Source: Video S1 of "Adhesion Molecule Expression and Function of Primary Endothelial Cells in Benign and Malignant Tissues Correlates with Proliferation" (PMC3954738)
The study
The authors isolate endothelial cells, the cells that line blood vessels, from mouse heart, lung, repair tissue and tumours using magnetic beads that are then removed. They compare surface markers, size and behaviour in culture between sources, with an established endothelial line as a reference.

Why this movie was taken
It shows the reference line, H5V, an immortalized mouse heart endothelial cell line; companion movies show primary heart and tumour endothelial cells. No treatment is mentioned. For the migration assay, cells were seeded in small culture dishes with an insert, in endothelial growth medium with 10% serum, and filmed once attached; the text does not say separately that H5V was handled this way. Single panel, greyscale transmitted light (it looks like phase contrast), no fluorescent marker. The movie covers 33 h, played at 30 frames per second; the file has about 300 distinct frames, so roughly 6 to 7 min apart (inferred). No clock or scale bar is visible.

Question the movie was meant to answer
How do H5V cells move over 33 h, and do their number, shape or arrangement change?

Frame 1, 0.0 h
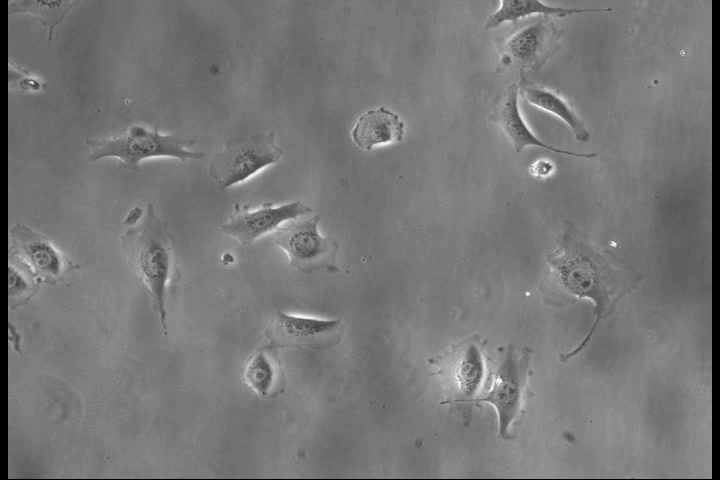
H5V cells are immortalized mouse heart endothelial cells, and here they sit at low density, attached and spread but far from the continuous sheet that endothelium forms inside a vessel. About twenty cells lie singly or in pairs with bare substrate between them, so few are held in place by neighbours. In cultured endothelial cells generally, actin polymerization pushes a thin lamella forward, new integrin adhesions grip the substrate, and myosin contraction pulls the body along and frees the rear; serum and growth factors promote both this motility and division. The movie asks how these cells use that machinery over 33 h, and whether they multiply or change shape or arrangement.

Many cells already look polarized: the one in the close-up has a broad, thin skirt at one end and a narrow tail at the other, probably its front and rear, though one frame cannot prove direction. Smooth concave edges between pointed corners suggest contractile tension strung between adhesion sites. Nuclei with dark nucleoli and granules gathered around them, probably mitochondria and vesicles, indicate intact cells. Shapes vary from spindle to fan to a compact disc with a ruffled rim, and no cell is clearly in mitosis. The small refractile bodies are probably debris or dying cells.

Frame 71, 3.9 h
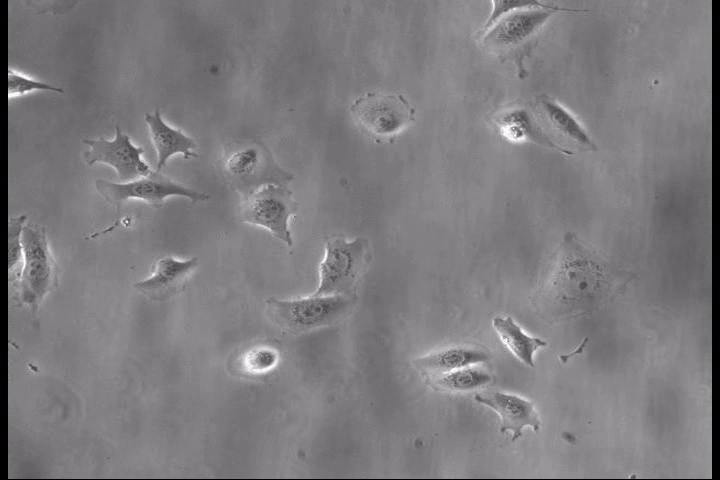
H5V cells are proliferating as well as moving: four cells complete division within about three hours, adding four cells. Each draws in its spread body, turns bright as it thickens, and splits; the first has two joined lobes by 0.7 h. Probably integrin adhesions are dismantled while cortical actomyosin rounds the cell for spindle assembly, then a contractile ring cleaves it. Daughters re-spread with knobbly, ruffled margins within roughly an hour, and one pair then moves well apart while another still lies side by side. A fifth cell, lower in the group, has just become compact and bright, so it may be entering mitosis.

Non-dividing cells mostly crawl modestly and turn: one swings its broad lamella around and ends touching a neighbour. The large cell on the right loses its long tail, leaving a fragment on the substrate, consistent with rear adhesions outlasting the membrane link. The ruffled disc-shaped cell flattens but hardly travels.

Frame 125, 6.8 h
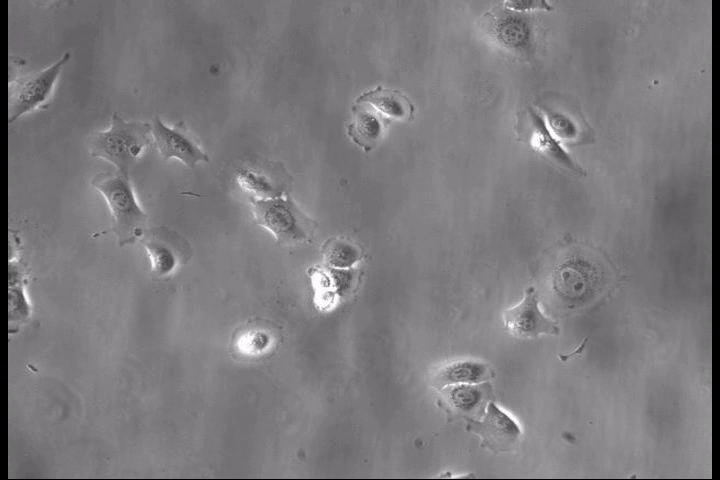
H5V cells keep cycling through division: four complete cleavage here and a fifth is cleaving. The spindle at the upper-left edge is a sphere by about 4.1 h and two lobes by 4.4 h, and a seam separates its spread daughters by 5.0 h. The ruffled disc-shaped cell, spread at 4.9 h, is round at 5.4 h, two-lobed by 5.8 h, and by 6.8 h is two daughters flattening side by side. In the central pair, the upper cell follows almost the same timing, then its neighbour rounds at 6.3 h and is two bright lobes by 6.6 h. A cell at the left edge also splits near 6.5 h, against a spread neighbour. Touching cells therefore need not hold each other back from mitosis at this density. The compact cell I flagged as possibly entering mitosis stays single and only partly rounded for three hours, so slow mitotic entry and poor spreading both remain possible.

Migration remains local and changes direction. The left spindle-shaped cell stretches a tail that thins and breaks, leaving a fragment, then turns roughly a right angle. The small cell below it reverses polarity: its lamella contracts and a new fan opens on the opposite side, probably through relocated actin assembly and myosin contraction.

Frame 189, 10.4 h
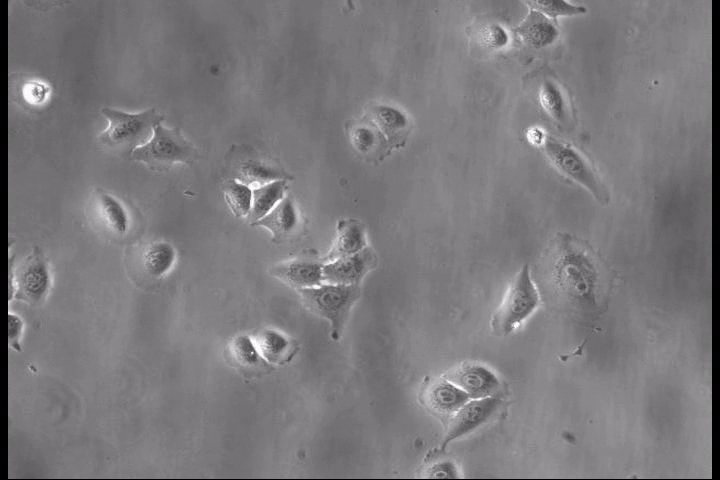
H5V cells are now building small islands by division, because daughters re-spread without leaving one another. Five cells divide here, besides the earlier cleaving pair, which flattens by 7.4 h. In the touching pair left of centre, the lower cell rounds first and the upper follows within about 0.6 h; by 8.6 h they are four cells, still packed together at 10.4 h. The compact cell becomes a full sphere at 7.4 h and is two-lobed by 7.7 h, so its long partial rounding ended in mitosis. A cell near the top edge divides at about 8.0 h, and one at the left edge is two lobes by 8.5 h. The upper-left spindle cell, a daughter of the earlier division at that edge, shortens and is round at 10.4 h, perhaps entering mitosis.

Cadherin adhesion may hold the islands together, though bright seams alone cannot show junctions. Contacts are not permanent: two left-hand cells pull away from their group. The cell beside the large one stretches long arms, then retracts them by 9.8 h with little net travel, probably as contraction overcomes adhesion at the tips.

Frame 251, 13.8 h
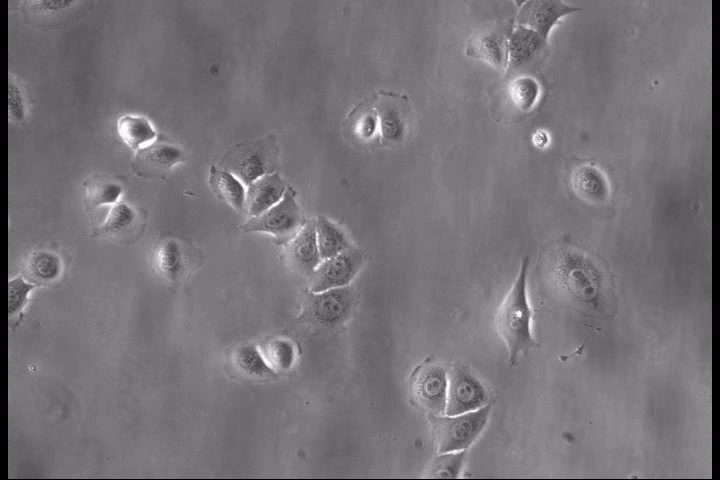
H5V islands now merge into larger groups, so migration and changes in cell shape add to division in building multicellular contacts. The two four-cell islands left of centre meet end to end, making a chain of eight by 13.8 h: the lower island draws in its long tails and packs more compactly while its edge comes up against the upper one. The lower trio likewise gains a bright seam with the cell beneath it. Probably cadherins stabilise such contacts while myosin shortens unattached tails, though phase contrast cannot show either.

Only one division is clear: the left spindle cell thickens at 12.6 h, is two bright lobes at 13.2 h, and its daughters have flattened by 13.8 h, still touching. The cell below it also thickens, then re-flattens undivided, so brightening alone does not prove mitosis. The upper-left rounded cell re-spreads by 11.5 h, but the field edge could hide a sister. One cell of the pair nearby has just contracted brightly, possibly entering mitosis.

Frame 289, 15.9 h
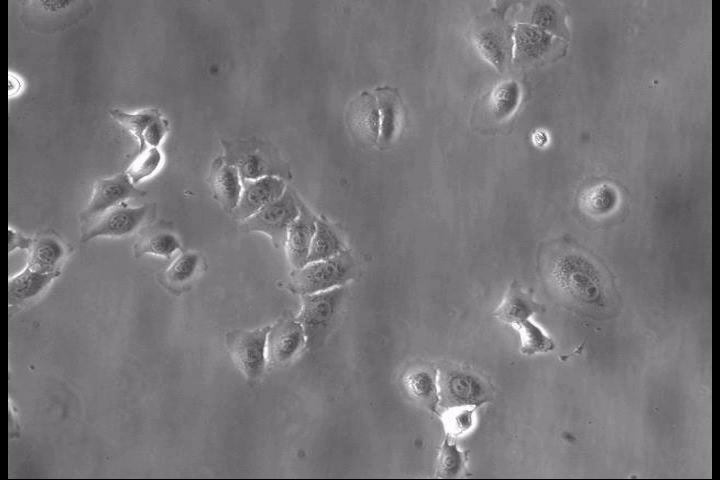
H5V cells divide in a near-synchronous burst, probably by chance since they lie far apart: three complete mitosis within about an hour. The contracted upper-left cell I flagged is round by 14.1 h and blebs as it splits at 14.5 h; such blebs probably vent cortical pressure during cleavage. The lone cell below the left pair is two-lobed by 14.8 h. The long spindle cell beside the large one goes from stretched to a sphere within 0.4 h, then cleaves, so an elongated, polarized shape is no barrier to mitosis. All three daughter pairs re-spread still touching. The lower cell of the bottom trio rounds at 15.9 h, perhaps next to divide.

Migration closes gaps as well. The lower pair and the chain's end cell extend toward each other and meet by about 15.6 h, making a chain of ten. The left pair elongates and meets a lamella from the upper-left group; the lamella's owner then contracts brightly, leaving only a slender contact.

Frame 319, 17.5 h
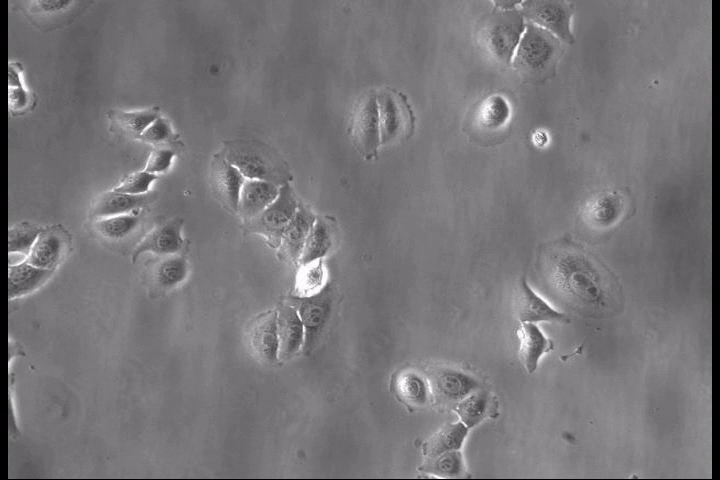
H5V divisions now add cells inside existing groups and help link them. Three cells complete mitosis. The rounded cell in the bottom trio is two-lobed by 16.2 h, and its daughters flatten into a row still touching their neighbours. A cell at the left edge also splits. The contracted lamella-bearing cell at upper left becomes a sphere by 16.2 h and cleaves by 16.4 h, so its contraction was mitotic entry rather than simple retraction. Its daughters re-spread between the pairs above and below, forming a six-cell chain.

In the chain of ten, a middle cell narrows slowly, then rounds abruptly between 17.3 and 17.5 h while staying lodged between its neighbours. It is probably entering mitosis, and cadherin contacts may persist as its substrate adhesions release; in other cultured cells, mitosis weakens adhesion to matrix but strengthens adhesion to neighbours [PMC10104879]. The chain's lower end packs tighter and swings inward.

Beside the large undivided cell, one recent daughter stretches along its margin, probably pulled taut between contacts and adhesions.

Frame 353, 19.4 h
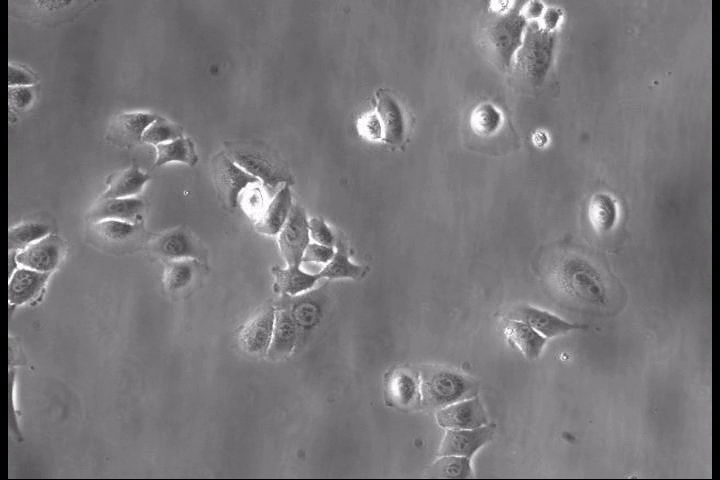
H5V divisions now come from within the established chain, while some of its contacts give way. The rounded middle cell is two lobes by 17.9 h and its daughters are flattening by 18.2 h, one sending a pointed arm onto bare substrate. The neighbour above then rounds by 18.5 h, is two-lobed at 18.8 h and has re-spread by 19.4 h, its daughters wedged among the others. The chain's lower trio is left with only a slender contact, perhaps because rounding pulled on the junctions there. A cell in the top group also divides, between 18.8 and 19.1 h. A cell higher in the chain and one of the top-centre pair are bright and rounded at 19.4 h, probably entering mitosis.

The six-cell left chain thins at its middle and parts into two trios, so multicellular links remain reversible. The daughters beside the large cell retract from its margin and compact together, probably as contraction outweighs their hold on it.

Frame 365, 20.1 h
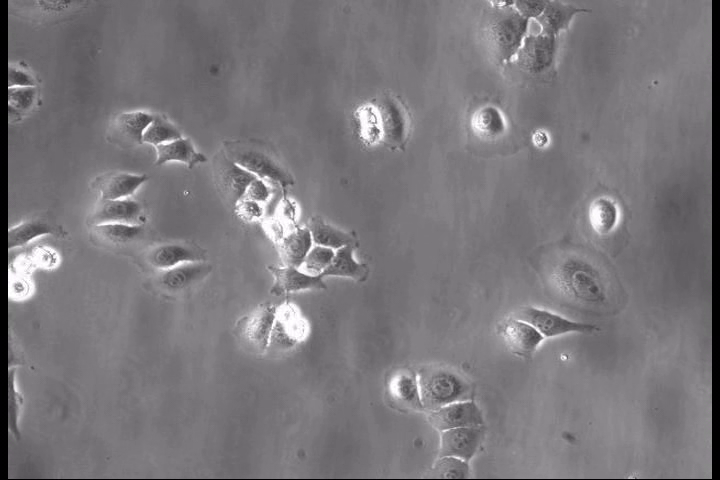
H5V cells pass through another cluster of divisions, now mostly inside groups: five cells cleave within 0.7 h. Both flagged cells were entering mitosis: the one in the chain is two-lobed by 19.5 h and its daughters are re-spreading at 20.1 h, while the one in the top-centre pair splits from 19.9 h. The chain cell just below rounds by 19.6 h and is two-lobed at 19.9 h. In the lower trio, a cell still flat at 19.6 h is bright at 19.8 h and two-lobed by 20.1 h. In the left-edge trio one cell divides by 20.0 h as its lower neighbour rounds, perhaps next. Adjacent cells dividing in succession probably reflect shared ancestry and similar cycle lengths, though chance is possible.

Rounding strains contacts: thin threads, probably retraction fibres or stretched junctional tethers, link dividing cells to neighbours, including the lower trio to the chain. In the top group, the recent daughters flatten, and one extends a pointed arm.

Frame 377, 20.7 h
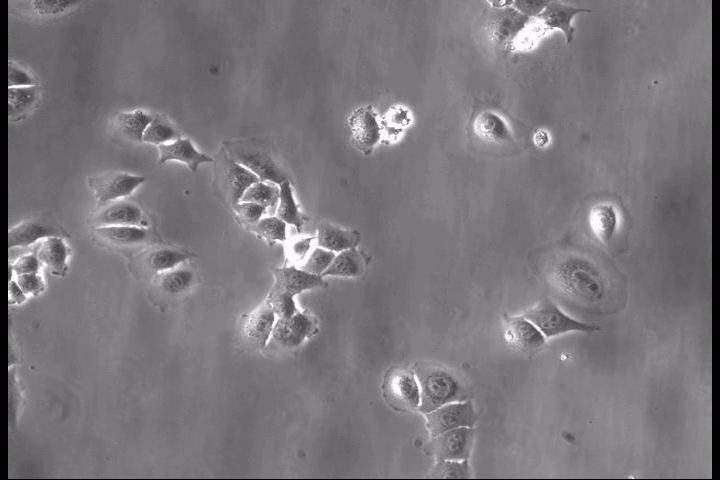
H5V cells re-join separated groups as daughters re-spread after division. In the lower trio, the dividing cell's daughters flatten from about 20.5 h, and the upper one extends along the thin thread to the chain, replacing it with a broad cell bridge by 20.7 h. The thread may have kept adhesive guidance through mitosis, so rounding strained this link without severing it.

In the top-centre pair, the second cell is still spread at 20.1 h, a sphere by 20.3 h and two blebbing lobes by 20.6 h, while its neighbour's daughters flatten beside it. At the left edge, the rounded cell I flagged has apparently divided, leaving four small, re-spread cells packed together. In the top group a cell rounds by 20.4 h and looks irregularly lobed at 20.7 h, probably cleaving.

In the chain, the newest daughters flatten into the row, one as a slender wedge. The cell just below them contracts brightly from 20.6 h, perhaps entering mitosis, though squeezing by its neighbours could look similar.

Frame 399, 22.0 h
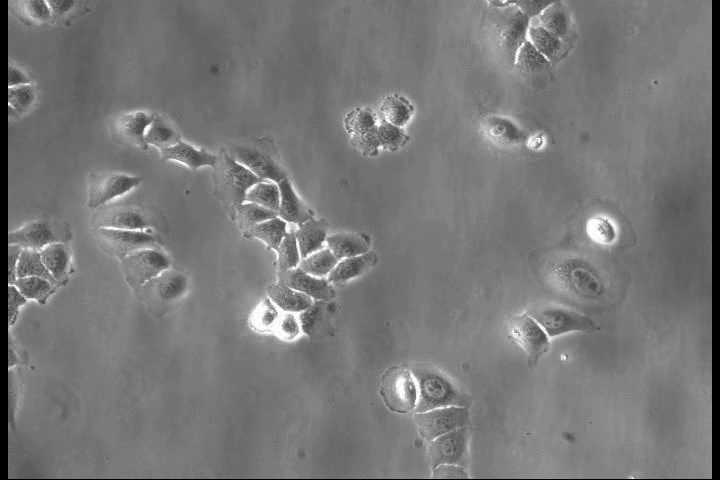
H5V divisions now fill gaps within the groups and compact them. The contracted chain cell I flagged was in mitosis: it is two bright lobes by 21.0 h, and its daughters flatten from 21.4 h into the notch between the chain and its side branch, sealing it with neighbours by 22.0 h. The irregularly lobed cell in the top group also cleaves, and its daughters are packed in by 22.0 h while the neighbour's pointed arm withdraws. A cell at the upper-left corner of the field rounds by 21.1 h, is two-lobed at 21.4 h and has flattened again at 22.0 h. The top-centre pair is now a four-cell rosette with ruffled rims.

At the chain's lower end, the left cell and the one beside it, both flat at 21.7 h, contract into two bright bodies by 22.0 h. They are the sisters born when the compact cell divided near 7.7 h, so they are probably entering mitosis together after about 14 h. The cell above the large one rounds within its thin skirt, perhaps preparing to divide.

Migration adds one link: the upper-left trio's end cell elongates and meets the chain's top, probably by lamellar extension.

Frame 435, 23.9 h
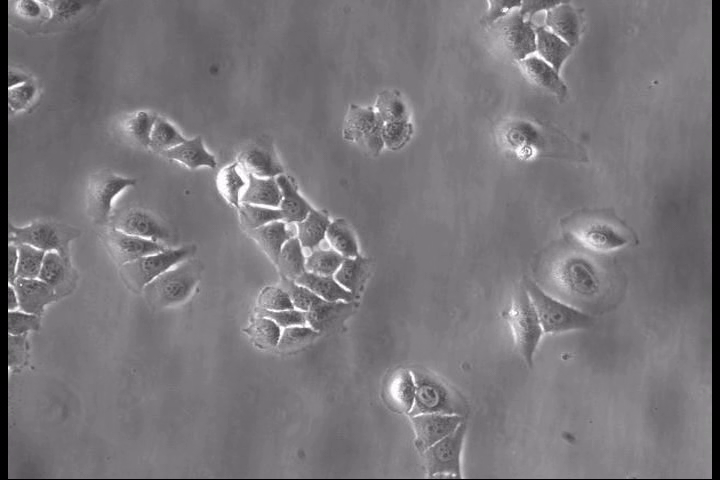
H5V divisions thicken the chain's lower end into a compact cluster. The two contracted sisters there complete mitosis almost together: one is two-lobed at 22.3 h while the other is still a sphere; by 22.6 h there are four small bodies, which flatten from 23.0 h into four cells packed side by side. Neighbours probably confine the daughters and offer cadherin contacts, so they settle together instead of dispersing. The chain's upper-left cell is flat at 23.6 h but bright and rounded at 23.9 h, probably entering mitosis and testing the link to the trio.

The side branch folds closer to the chain, probably through junctional tension.

The cell above the large one re-spreads into a spindle without dividing, so its rounding was not mitotic. The lone upper-right cell opens a broad, thin lamella beyond its attached refractile body, polarizing with little net travel so far.

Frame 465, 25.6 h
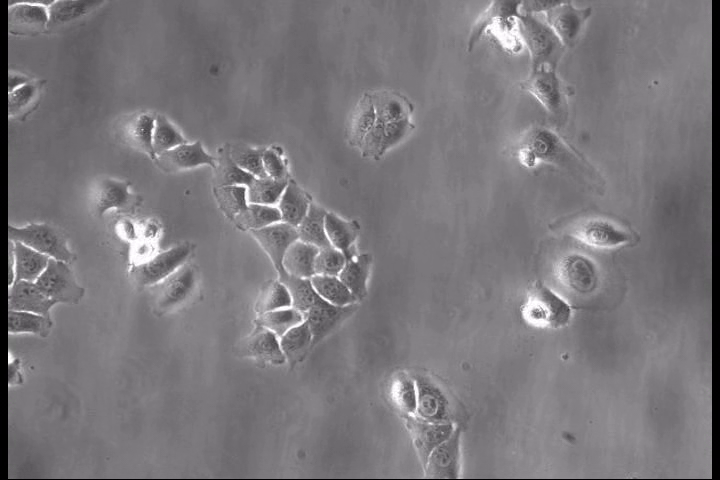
H5V cells divide in neighbouring pairs at the edges of their groups, and the groups survive it. The flagged upper-left chain cell is two-lobed by 24.5 h. The cell at the chain's top, still spread at 23.9 h, is a sphere at 24.2 h and two lobes at 24.8 h. By 25.6 h all four daughters lie flat in the row, and the trio's tip again abuts them, so mitosis did not permanently break that link.

In the left group, the upper cell rounds by 24.8 h and cleaves by 25.3 h; its neighbour then rounds, probably next to divide. A top-group cell cleaves around 25.3 h, while the group's lowest cell stretches away on a narrow neck. The spindle cell beside the large undivided one draws in between 25.3 and 25.6 h, perhaps entering mitosis.

Within the chain, small refractile spots between cells disappear as margins come together, and its long concave edge suggests shared tension. The top-centre rosette smooths into a compact disc, probably through closer cell–cell adhesion.

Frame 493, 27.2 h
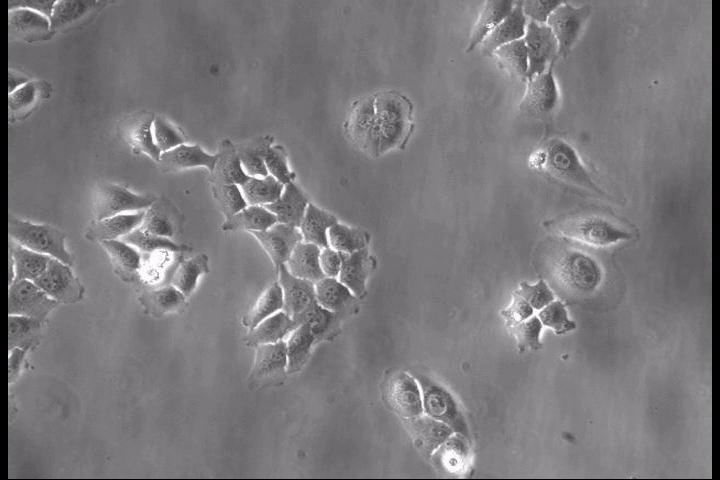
H5V cells divide one after another within the left group. The rounded neighbour I flagged has split by 26.1 h. The lowest cell, flat at 25.6 h, is a sphere by 26.1 h and two blebbing lobes by 26.4 h. The spindle between them then rounds by 26.7 h and is two-lobed at 27.2 h. Daughters re-spread against their neighbours, so the row broadens into a patch.

Below the large cell, both members of the pair divide almost together, making four lobes by 26.4 h and a ruffled four-cell rosette by 27.2 h. If this is the pair born near 15 h, their cycle lasts about 11 h, and shared birth explains the synchrony. The large cell remains undivided, perhaps having left the cycle.

The top group's daughters flatten with a seam between them, and the outlying lowest cell rejoins more broadly, probably through junctional contraction and spreading. A bright, rounded cell in the bottom group shows no clear cleavage after over an hour, so it may be delayed in mitosis or dying.

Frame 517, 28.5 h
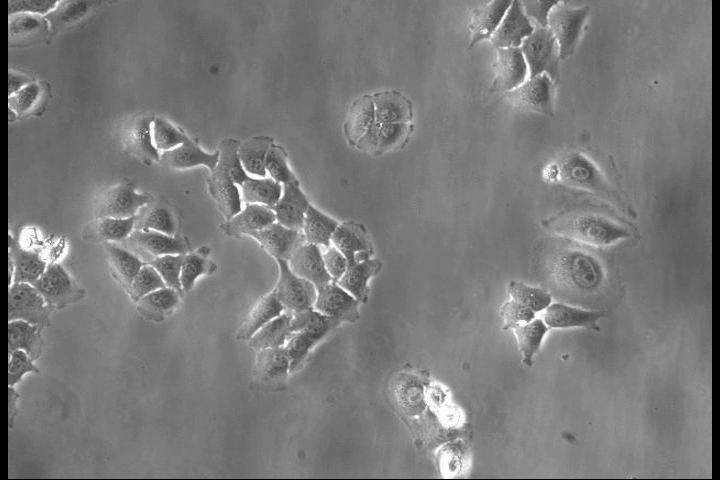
H5V cells complete mitosis quickly and then fit their daughters into the group. In the left patch, the blebbing lobes flatten by 27.6 h and are polygonal cells with continuous seams by 27.8 h. The patch's outline then smooths, probably as cell-cell adhesion and shared cortical tension compact it.

Two more cells divide. In the bottom group, one still flat at 27.8 h is a sphere by 28.0 h and two lobes by 28.3 h. At the left edge, the upper cell thickens into a lens at 28.0 h, rounds around a dark bar, possibly its chromosome plate, by 28.3 h, and is two blebbing lobes at 28.5 h. Against this half-hour pace, the bottom group's other cell has stayed rounded for about 2.7 h, so it is probably held up in mitosis, although early death could look similar.

The rosette's daughters extend pointed arms outward, one beneath the large cell, yet stay joined at the centre. The top group's outlier is drawn in, losing its neck. The lone upper-right cell creeps only about a fifth of its own length, carrying its refractile body.

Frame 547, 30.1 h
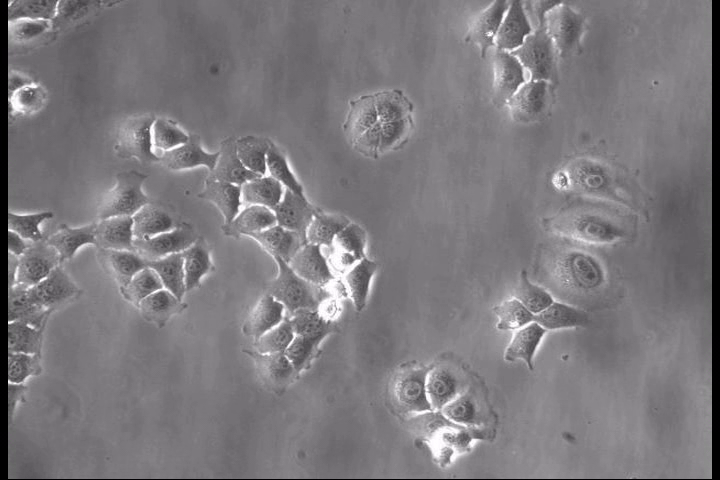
H5V groups now merge across the gap on the left. The two blebbing lobes at the left edge have flattened by 29.0 h, and by 29.3 h a slender cell, probably one of those daughters, bridges to the neighbouring patch. It has broadened by 30.1 h, so the link is holding, perhaps through cadherins. Re-spreading after mitosis thus again supplies the outward reach that joins groups.

The chain's thick bulge starts another neighbouring run: a cell still flat at 29.6 h is bright at 29.9 h and two blebbing lobes by 30.1 h, just as the cell above rounds. The outermost cell beside them is left stretched into a wedge.

In the bottom group, the new daughters spread into tight polygons by 29.6 h. The long-rounded cell below starts to cleave at about 29.6 h, nearly four hours after rounding: it is two-lobed at 29.7 h, and by 30.1 h a third lobe is spreading. Three lobes after so long a mitosis suggest an abnormal, perhaps tripolar, division, although large blebs could mimic a third daughter.

The rosette below the large cell closes its central gap, its four margins meeting in a cross, probably by junctional tightening.

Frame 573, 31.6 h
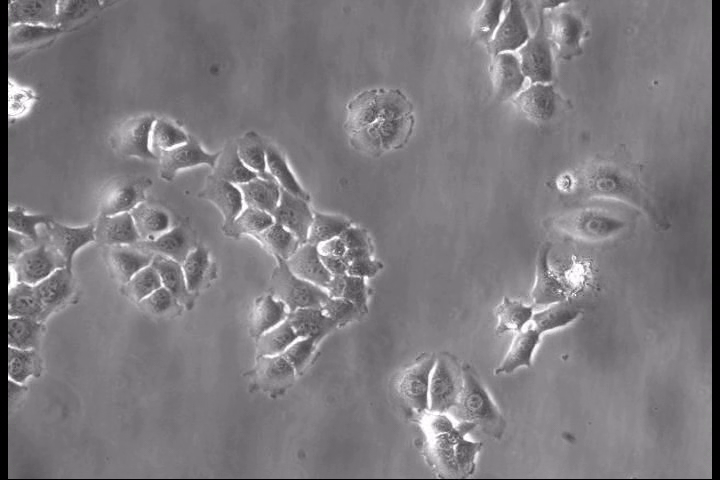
The large H5V cell that never divided now appears to die, the clearest loss so far. It is still spread with an intact nucleus at 30.4 h, collapses to a sphere and then a bright, lobed body within minutes by 30.6 h, and becomes a granular mass ringed by fragments that has not re-spread by 31.6 h. Mitosis can look similar at first, but cells here hold the sphere for about a quarter of an hour or more before cleaving. The speed, the fragments and the lack of re-spreading favour apoptosis, in which caspases typically drive actomyosin blebbing. The adjoining rosette cell stretches an arm alongside the remains, while the rosette's central contacts loosen.

Division outpaces this loss: in the chain's bulge, several neighbours are rounded or cleaving together at 30.4–30.6 h, and by 31.1 h they have flattened into a tight patch of small cells. A cell at the upper-left edge is also two-lobed by 30.8 h.

In the bottom group, the lobes of the long-rounded cell flatten by about 31.3 h into small, spread cells, apparently three, so the delayed division yields daughters that survive at least this long. A neighbour there, flat at 31.3 h, is bright at 31.6 h, perhaps entering mitosis.

